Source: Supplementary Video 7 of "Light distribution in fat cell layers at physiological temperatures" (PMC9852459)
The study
The authors model how light travels through layers of packed fat cells and compare this with optical coherence tomography of human and pig fat slices and with microscopy of abdominal fat in living, anaesthetised white rats. They also test heating, compression and an optical clearing agent (PEG-300).

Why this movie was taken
It appears to belong to the set of rat abdominal fat recordings. The fat was exposed by laparotomy and filmed with a monochrome camera through a 10x objective, under white light, a green 517 nm LED or a red 632.8 nm He-Ne laser. The caption gives only the number; the grainy texture suggests laser light, but this is not certain, nor is whether light is reflected or transmitted, or whether any treatment is applied. There is no stain or fluorescent marker: grey level is light intensity. Single panel, no clock or scale bar. The methods give 25 frames per second for the rat fat videos; the playback rate of this file is not confirmed.

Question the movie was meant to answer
How is light distributed across a layer of living fat tissue, and does the pattern change during the recording?

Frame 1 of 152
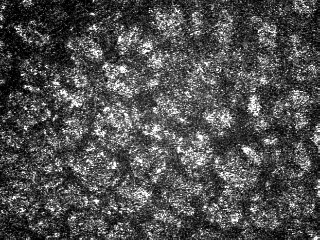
White fat is packed with adipocytes, each almost filled by one triglyceride droplet that squeezes the nucleus and cytoplasm into a thin rim. Capillaries, a little collagen and watery interstitial fluid occupy the spaces between cells. The droplet stores energy, and its lipid also has a higher refractive index than the surrounding fluid, so each rounded cell can act as a small lens, gathering light in some places and leaving others dim. In warm, living fat much of this lipid is liquid. Its physical state, the cells' shape and packing, blood flow and breathing can all alter the light's path, and the recording asks whether the pattern holds steady.

At the start, the layer distributes light very unevenly: rounded and elongated bright patches lie among darker, partly connected gaps. Some patches probably mark single adipocytes or the light they concentrate, but overlapping cells at different depths could produce the same mosaic, and no membrane, nucleus or vessel can be identified with confidence. The dark area between the compact bright patches could be an intercellular space, a small vessel that absorbs light, or simply a zone from which light is deflected. Fine grain, probably laser speckle, hides cell borders. One frame cannot show whether blood or tissue is moving.

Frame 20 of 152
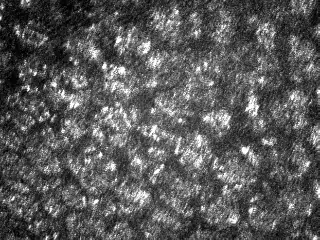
The fat layer moves briefly, but its way of distributing light does not change. The same bright patches and dark gaps persist, with their neighbours in the same order, so the adipocytes have not visibly rearranged, swollen or lost lipid. Early on the patches hold nearly still. The whole mosaic then shifts sideways by a fraction of a patch width and comes most of the way back, carrying cells and gaps together.

The fine grain, sharp at first, softens and draws out into short parallel streaks during and after this shift. Laser speckle would do this if the tissue moved while each exposure was being taken. Breathing or the pulse probably tugs on the exposed fat, although handling or stage vibration could do the same, and one excursion cannot establish a rhythm. The streaks run through many patches at once, so they do not show blood flowing in individual capillaries. Small brightness changes within patches probably reflect this smearing rather than altered lipid.

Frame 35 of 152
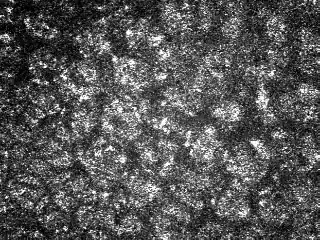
The fat trembles slightly, rests, and then begins a larger displacement, still without changing how it distributes light. The tremble is under a tenth of a patch width, and the grain smears only while it lasts. Through the middle of the interval the adipocyte layer stays in place and the speckle is crisp. The grain then streaks obliquely as the whole mosaic moves by about a quarter of a patch width, and the path turns sideways for almost as much again. By the end the layer lies about two-fifths of a patch width from its resting place. The grain has sharpened, so the tissue was moving more slowly during that exposure, but the displacement need not be over.

Patches across the field move by nearly equal amounts and keep their neighbours, so something outside the cells is carrying the layer, with no visible stretching or squeezing of individual adipocytes. A breath, the pulse, or a shift of the preparation or stage could do this, and two movements do not prove a rhythm. The patches keep their pattern when the grain sharpens, which supports smearing rather than lipid change as the cause of their earlier flicker.

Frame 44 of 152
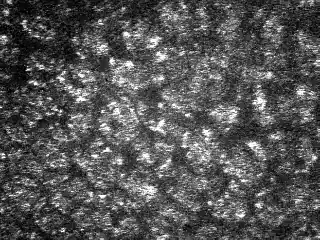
The fat layer completes its displacement, rests at the new position, and then starts back, and the adipocytes still distribute light in the same pattern. It first moves on the same way for about three frames, slowing as it goes, until it lies more than half a patch width from where it began. There it holds almost still with crisp speckle for several frames. The grain then streaks and the mosaic reverses, travelling about a third to two-fifths of a patch width back by the end.

Bright patches and gaps travel together, so a pull from outside the fat cells remains the likeliest cause. The outward movement and the start of the return are about ten frames apart, a third to two-fifths of a second at ordinary playback rates. Anaesthetised rats in other work breathed about 53 to 61 times a minute with heart rates of about 300 to 366 [PMC5668264], so this spacing is quick for successive breaths and slow for heartbeats, although out and back could belong to one breath. Motion averages the speckle and makes some gaps look smoother and darker; this does not show vessels filling or fluid entering.

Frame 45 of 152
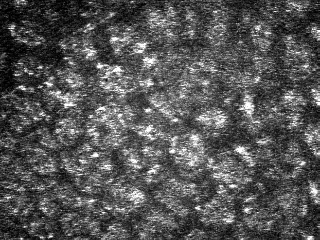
The return of the fat layer is under way and is fast: between two successive frames the adipocyte mosaic slides by nearly half a patch width. It passes the position from which it first set out and ends about a quarter of a patch width beyond it, so this is more than a simple recoil to the starting point. If a patch is about one adipocyte wide and each exposure lasts about 40 milliseconds, that is probably tens of micrometres in one exposure. Such speed suits a tug from breathing or pulse, or a shift of the preparation, better than any change made by the cells themselves.

Patches across the field move by nearly the same amount and keep their neighbours, so there is no clear sign of squeezing or shear. The bright patches at the trailing edge are fat carried into view, not cells starting to concentrate light. Some gaps that looked smooth and dark a frame ago are grainy again, which supports motion averaging or compression, rather than vessel filling, as the cause.

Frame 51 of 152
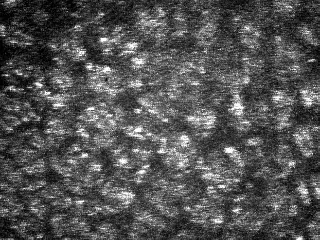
The fat layer carries its backward stroke a little further, rests, and then sets off again the same way, and its light pattern survives both movements. It slides by about a fifth of a patch width over the first two frames, holds nearly still for about four with crisp speckle, and in the last frame moves roughly another fifth as the grain smears into streaks along that motion.

During the rest several rounded, evenly grainy patches stand out, one edged by a bright arc. These are probably adipocytes or the light they focus, with the arc perhaps light bent at a curved cell border. The arc keeps its place beside its patch when the layer moves again, so it belongs to the tissue rather than to passing speckle.

The two backward steps begin about eight frames apart, close to the ten between the outward movement and the return. Because these steps add up instead of cancelling, they look less like the same tug repeated and more like a layer being moved to a new place in stages, whether by slipping tissue, handling or the stage. Breathing or pulse could still contribute. No cell visibly deforms.

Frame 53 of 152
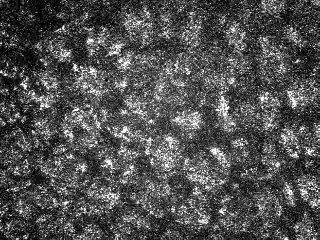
The fat layer makes the main part of its second backward step and then stops, and the adipocytes keep distributing light in the same way. The mosaic slides sideways by about half a patch width, along the line of the previous frame's streaks, and now lies more than a full patch width from where the recording began. By the end the speckle grain is crisp, so the tissue was nearly still during that exposure. The small shift in the last note was therefore probably the start of this larger movement.

Patches near the edges and centre travel almost equally far, and the bright arc stays beside its rounded, grainy patch. That fits a whole-layer displacement from outside, from breathing, pulse, slipping tissue or a moved support, rather than adipocytes squeezing or sliding past each other. Rounded patches that looked streaked regain their even texture as the motion stops, so their changed look reflects smearing, with no sign of altered lipid or blood filling.

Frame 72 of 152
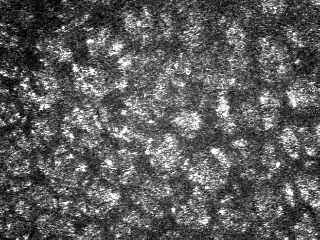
The fat layer stays at its new position throughout this interval, and its adipocytes keep distributing light in the same pattern. The mosaic wavers sideways by less than a tenth of a patch width and ends almost exactly where it began. This place is more than a patch width from the first resting place, so the layer has been relocated and has not recoiled.

The whole field brightens slowly by about a tenth while the tissue stays put. Bright patches and dim gaps gain in nearly the same proportion everywhere, which suits drifting illumination or camera exposure better than a change in lipid or blood, since those should alter some regions more than others.

At the end the grain draws out slightly while the patches stay in place, probably from a small tremor. The rounded patch and its bright arc look clearer then, because motion averages the speckle and leaves the coarser light pattern that belongs to the tissue. The absence of any large displacement for about nineteen frames argues against a regular tug every seven to ten frames.

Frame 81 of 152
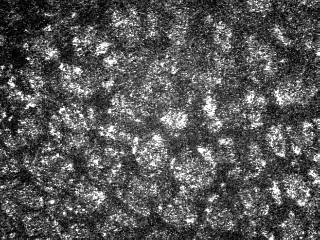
The fat layer rests, trembles, rests again and is then carried sideways by about half a patch width, the same way as the earlier backward steps, while its adipocytes keep distributing light in the same pattern. During the tremble the speckle draws into long oblique streaks, yet the mosaic stays within about a tenth of a patch width of its resting place. The tissue was therefore probably caught during a quick movement or a reversal. The larger slide falls almost wholly in the last two frames and ends with crisp grain, so the layer had slowed or was turning around.

Patches across the field move together, and the rounded patch keeps its outline and its bright arc, so an outside pull still fits better than cell deformation. The tremble and the slide are about six frames apart, but the spacing of movements is uneven, which does little for a regular breathing or pulse rhythm.

The earlier slow brightening drops back by about a twentieth in one frame, evenly across the field, as a change in illumination or exposure would do. Flowing blood could blur speckle locally, but the gap beside the compact bright patch switches from smooth to grainy in one frame, which more likely reflects motion averaging or compression.

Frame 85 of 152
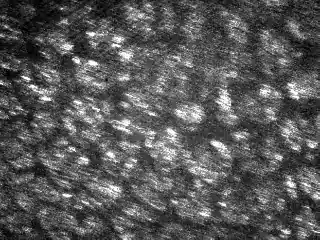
The fat layer pauses, shakes in place and then swings part of the way back along a bent path, while the adipocytes keep sending light to the same patches. The mosaic barely moves in the first two frames, yet the speckle averages out almost completely and without streaks. That points to brief tilting, depth movement or trembling in several directions, because a straight slide would leave streaks. With the grain suppressed, rounded, more evenly lit areas separated by dim gaps stand out, the best view yet of the light pattern that belongs to the tissue, probably shaped by the adipocytes.

The layer then shifts obliquely by about a quarter to a third of a patch width, and in the last frame slides nearly half a width sideways, undoing the displacement it had just made. It ends about a third of a patch width from its longer resting place. Displacement is almost equal across the field, so the changed patch texture does not show cells deforming. An out-and-back swing suits abdominal tissue loosely tugged by breathing or pulse, though a jolt to the preparation remains possible.

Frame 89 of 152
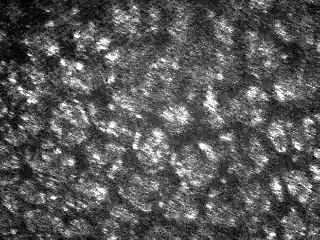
The fat layer reverses again and slides back sideways, while its adipocytes keep directing light to the same patches. The mosaic moves at a fairly even pace, about a seventh to a fifth of a patch width per step, and gives up most of the swing just made. Two opposite movements in quick succession suit soft, tethered tissue swinging after a tug, or its elastic recoil, though I cannot tell which. Breathing, pulse or a jolt could drive it.

Patches at the centre and near the edges travel almost equal distances, so the adipocytes show no measurable squeezing or shear. A tiny dark speck stays fixed as the fat passes beneath it, so the tissue or its support is moving relative to the optics.

As the streaks shorten, several rounded, grainy domains regain clear outlines, some with brighter margins. They are probably adipocytes or the light they bend, but overlap in depth could also produce them. Their return as smearing lessens argues against altered lipid.

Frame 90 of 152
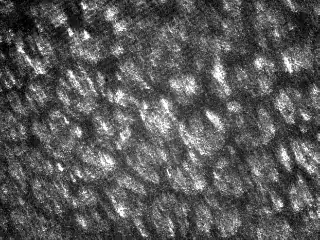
The fat layer makes the fastest jump noted so far, and in a new direction: in one frame the adipocyte mosaic travels slightly more than a compact patch width, about twice the earlier quick steps and nearly at right angles to the sideways swings before it. If each exposure lasts about 40 milliseconds and a patch is about one adipocyte wide, with rat fat cells averaging roughly 60 to 85 micrometres in other work [PMC4149534], the tissue moved at roughly two millimetres per second, far faster than fat cells could move themselves. A breath, pulse or jolt could have dragged the whole layer, and a shift of the animal or stage is also possible.

Bright patches from centre to margins move almost equally and keep their spacing, so the adipocytes show no clear stretching or shear. Many look drawn out, but all along one oblique direction, as smearing would do. That direction crosses the net displacement, so the path probably curved. Fat newly carried into view at the trailing edge accounts for the extra patches there, and the light pattern itself persists.

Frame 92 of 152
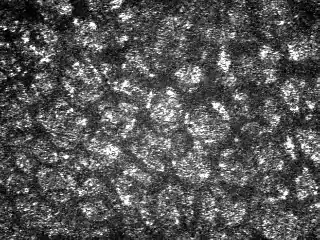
The fat layer turns nearly at right angles and slows, while its adipocytes keep sending light to the same patches. The mosaic first slides about a quarter of a patch width along the direction of the streaks just seen, then moves a similar distance across it as the grain sharpens into short dashes along the new path. This supports the earlier reading that those streaks marked a curving movement. A layer tethered by soft connective tissue could swing like this when breath, pulse or a jolt pulls on it, or as it recoils.

Patches across the field shift almost equally, so no cell visibly stretches or shears. Many that looked drawn out become rounded again, showing that smearing had made them long. The bright arc beside the large rounded patch stays elongated, so that shape belongs to the tissue, perhaps light bent at a curved adipocyte border. A fainter rim across the neighbouring dark gap also reappears, possibly another such border.

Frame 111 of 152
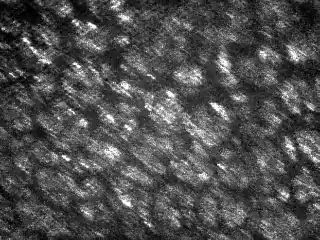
The fat layer sways around a new position, and its adipocytes go on distributing light in the same pattern. Twice the mosaic shifts sideways, first by about a quarter and later by about two-fifths of a patch width, and each time it comes back within several frames. It ends almost where this interval began. Soft, tethered tissue could swing this way after a tug. The fast jump before it was not undone, however: the layer still lies more than one and a half patch widths from where it rested in frames 53 to 72.

At the end the grain draws into strong oblique streaks with little net shift, so the layer was probably caught passing quickly through this position, or shaking. The streaks are about equally strong on both sides of the field and the patches keep their relative positions, so there is no sign of turning or shear. The faint rim across the dark gap fades as the speckle smears, so its loss does not show a cell border changing. Breathing or pulse could drive the sway; the lasting displacement is easier to explain by slipping tissue or a moved support.

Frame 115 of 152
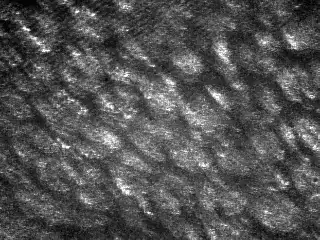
The fat layer leaves this resting position along a path that changes direction, while its adipocytes keep distributing light in the same pattern. The mosaic first moves sideways by about a fifth of a patch width, with the speckle streaking along that line. It then swings back and across by about a third, and goes on across by a little more, ending nearly half a patch width from its start. It does not come to rest, since the grain stays softened throughout. The final oblique streaks do not follow the net shift, which suggests another curved or shaking movement, probably of tethered tissue tugged by breathing, pulse or a jolt.

Patches on both sides and at the centre shift almost equally, so the layer is not turning or shearing. As the path turns, the drawn-out patches briefly look round again, probably single adipocytes or light they focus. Some gaps are then smooth although neighbouring patches are grainy; that points to compression more than motion, and flowing blood remains unproven.

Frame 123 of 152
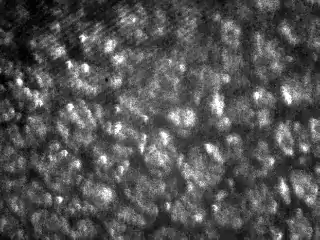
The fat layer makes its largest net displacement so far, and it is a return, while its adipocytes keep sending light to the same patches. The layer turns back, then slides more than a compact patch width within two frames. It nearly stops with crisp speckle, backs up obliquely, and moves on again. It ends about two compact patch widths from where the interval began, and within about a quarter of a width of where it rested in frames 53 to 72. The long shift made around frame 90 has therefore been undone. Recoil of tethered tissue, a breath, or the preparation or stage being moved back could do this. Patches from margin to centre shift almost equally, and the small dark speck again stays fixed while the fat slides past it.

Twice the motion averages the speckle without drawing the patches far out, and the same large patches and gaps emerge both times. The large rounded patch keeps a bright cap, which therefore probably belongs to the tissue, perhaps light focused by a curved lipid surface or by adipocytes overlapping in depth. The compact bright patch shows two lobes at the end but a single body during the earlier sweep, so its division is uncertain.

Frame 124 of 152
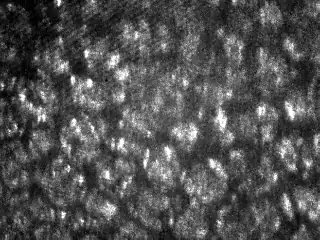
The fat layer is still being carried along, and the adipocytes keep sending light to the same patches. In one frame the mosaic slides about half a compact patch width, as fast as the step before it and along much the same line, while the small dark speck stays put. Patches near both sides, at the centre and lower down travel almost equally, so movement of the whole layer, or its elastic recoil, still fits better than squeezing of cells. Breath, pulse, a jolt or a moved support could supply it.

The speckle grain partly returns as streaks along the path, filling gaps that were smooth a frame ago and blurring the division between the compact patch's two lobes. A straighter sweep during this exposure would do this without any slowing, and vessels need not have filled or emptied.

The large rounded patch keeps its bright cap, and an oval patch nearby keeps a bright margin around a dimmer middle. Such a rim could be light bent at one adipocyte's curved lipid surface, though overlapping cells could also form it.

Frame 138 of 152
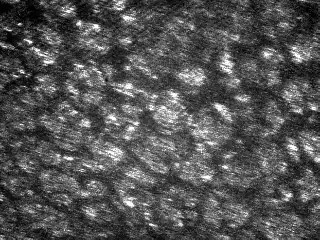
The fat layer lingers near its displaced position for about eleven frames, then makes the fastest movement noted so far, and its adipocytes still send light to the same patches. While it lingers, the mosaic wavers by up to nearly half a compact patch width, with the grain smearing now and then. The patches then smear into long, steep bands, about two patch widths in a single exposure. By the end the layer lies a little over two widths away along the line of those bands, almost exactly where it rested in frames 92 to 111.

The small dark speck stays sharp and fixed throughout, so the tissue moved past the optics. Patches from margin to margin travel almost equally far, and the large rounded patch keeps its bright cap. Even this stroke left no visible stretching, rupture or lipid change. The final speckle streaks run across the net shift, so the layer has probably turned again. A large stroke after a spell of small wavering suits a breath, gasp, jolt or moved support better than a regular heartbeat, but does not identify the cause. The return to an earlier position shows that the layer can shift by two patch widths and come back with its pattern intact.

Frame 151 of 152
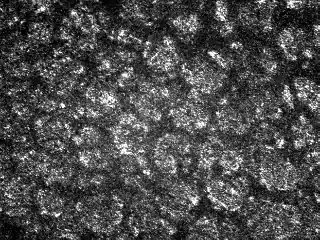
The fat layer makes one more violent movement and then settles, and its adipocytes again send light to the same patches. After little net movement at first, the mosaic almost vanishes into a smooth field, while the small dark speck stays sharp. The faint oblique lines left there are interference fringes that stay fixed as the tissue moves, which fits laser light. The tissue was probably sweeping across several patches during one exposure, perhaps also moving in depth; melting lipid could not reverse so quickly. The pattern is back in the next distinct exposure, about two compact patch widths away, and it then drifts only slightly with crisp grain.

As the pattern returns, residual motion averages away the speckle and gives the clearest view so far of rounded domains, some with brighter margins, separated by a branching dark gap. They are probably adipocytes or light bent at their borders, and they remain recognisable when the grain returns. The compact patch, bright arc and large rounded patch keep their spacing, so no lasting stretch or shear appears.

This movement and the violent one before it, about six frames apart, run the same way and add together. That fits two shoves, or tissue slipping in steps, better than the outward and return phases of one breath. I see no evidence that lipid or blood altered the light pattern.

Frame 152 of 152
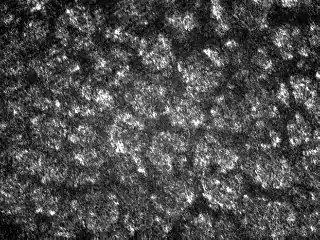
The fat layer has not fully come to rest: in one frame its adipocyte mosaic slides about a sixth of a patch width, faster than the slight drift just before, so calling it settled was a little early. Patches from side to side and from top to bottom move almost equally and keep their neighbours. A small residual sway of tethered tissue, or the start of another tug, would explain this without any change in the adipocytes. The bright spot at the margin has probably been carried into view along with the rest.

The grain softens, and some ring-like domains look more evenly filled. A dim centre that changes within one frame is partly speckle, so such rings are weak evidence for single cell borders. The larger patches and gaps persist. The recording therefore ends with light still unevenly distributed in a pattern that travels with the tissue; what drives the movement remains unresolved.

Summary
White fat packs lipid-filled adipocytes among thin watery spaces and capillaries. The lipid bends light more strongly than the fluid, so each curved cell can act as a small lens and light the layer unevenly. Throughout this movie (152 frames, about five seconds: a repeated frame about every sixth fits 25-per-second filming played at about 30), the fat moved while its bright patches kept their neighbours and spacing. After small tremors the layer moved over half a patch width one way in frames 33–38. It then went back past its start in two steps in frames 43–53, and stayed near that new place until frame 80. Sideways swings followed, and at frame 90 a fast jump carried it at right angles to a second resting place. It swayed there until about frame 114, came back by frame 118, and went a little beyond by frame 126. Violent strokes at about frames 136 and 142 carried it the other way, first to the second resting place and then about two patch widths further. It ended displaced by roughly two-fifths of the field height, still swaying slightly. No adipocyte visibly stretched, burst or lost lipid. Breathing, pulse, slipping tissue or movement of the preparation or stage could have driven this, but the movie cannot tell which.

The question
The movie answers this partly. Light is distributed very unevenly: bright, rounded or elongated patches lie among dim gaps, seen with crisp grain in frames 1, 53 and 151 and with speckle averaged out in frames 83 and 144. The pattern travels with the tissue but does not itself visibly change: patches shift together to within a few hundredths of a patch width, and after the large strokes they lie in the same arrangement. Rapid flicker, streaking and softening, as in frames 51 and 115, fit speckle smeared by motion, with some compression. The whole field also brightened by about a tenth in frames 53–73 and dropped by a twentieth at frame 74. Both changes were even across patches and gaps, so illumination or exposure is the likelier cause. Because no membranes are resolved, the movie cannot prove that single adipocytes focus the light, and without calibrated intensity or a known treatment, subtle lipid or blood changes cannot be excluded.

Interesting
1. The larger movements follow no regular beat; they carry the layer between several resting places, mostly sideways at first and later mostly at right angles to that. Anaesthetised rats in other work breathed about once a second with five to six heartbeats per second [PMC5668264], and neither predicts such steps. A companion recording through the same optics (Supplementary Video 6) stays within a tenth of a patch width for its first two seconds, then jumps late. Handling, stage movement or slipping therefore seems at least as likely as breathing. I am confident of the stepwise displacement, not of its cause. Filming with synchronised ECG, respiration and stage-motion records would separate these.

2. The layer ended far from its start without visible shear. Connective tissue may bind neighbouring adipocytes so that they move as a unit, while looser attachments let the layer slide; alternatively, the whole preparation or stage moved. The near-uniform displacement is clear, the mechanism a guess. Image-based strain mapping with reference marks on the adjacent tissue and the support would test it.

3. An arc and a capped, rounded patch kept their form through large shifts, while one compact patch showed two lobes around frame 123 but not in other averaged frames. The first two may be curved lipid surfaces or overlapping cells; I am moderately sure they belong to the tissue, and much less sure of the lobes. Focal stacks with lipid and membrane dyes, repeated with altered illumination angle, would test which.

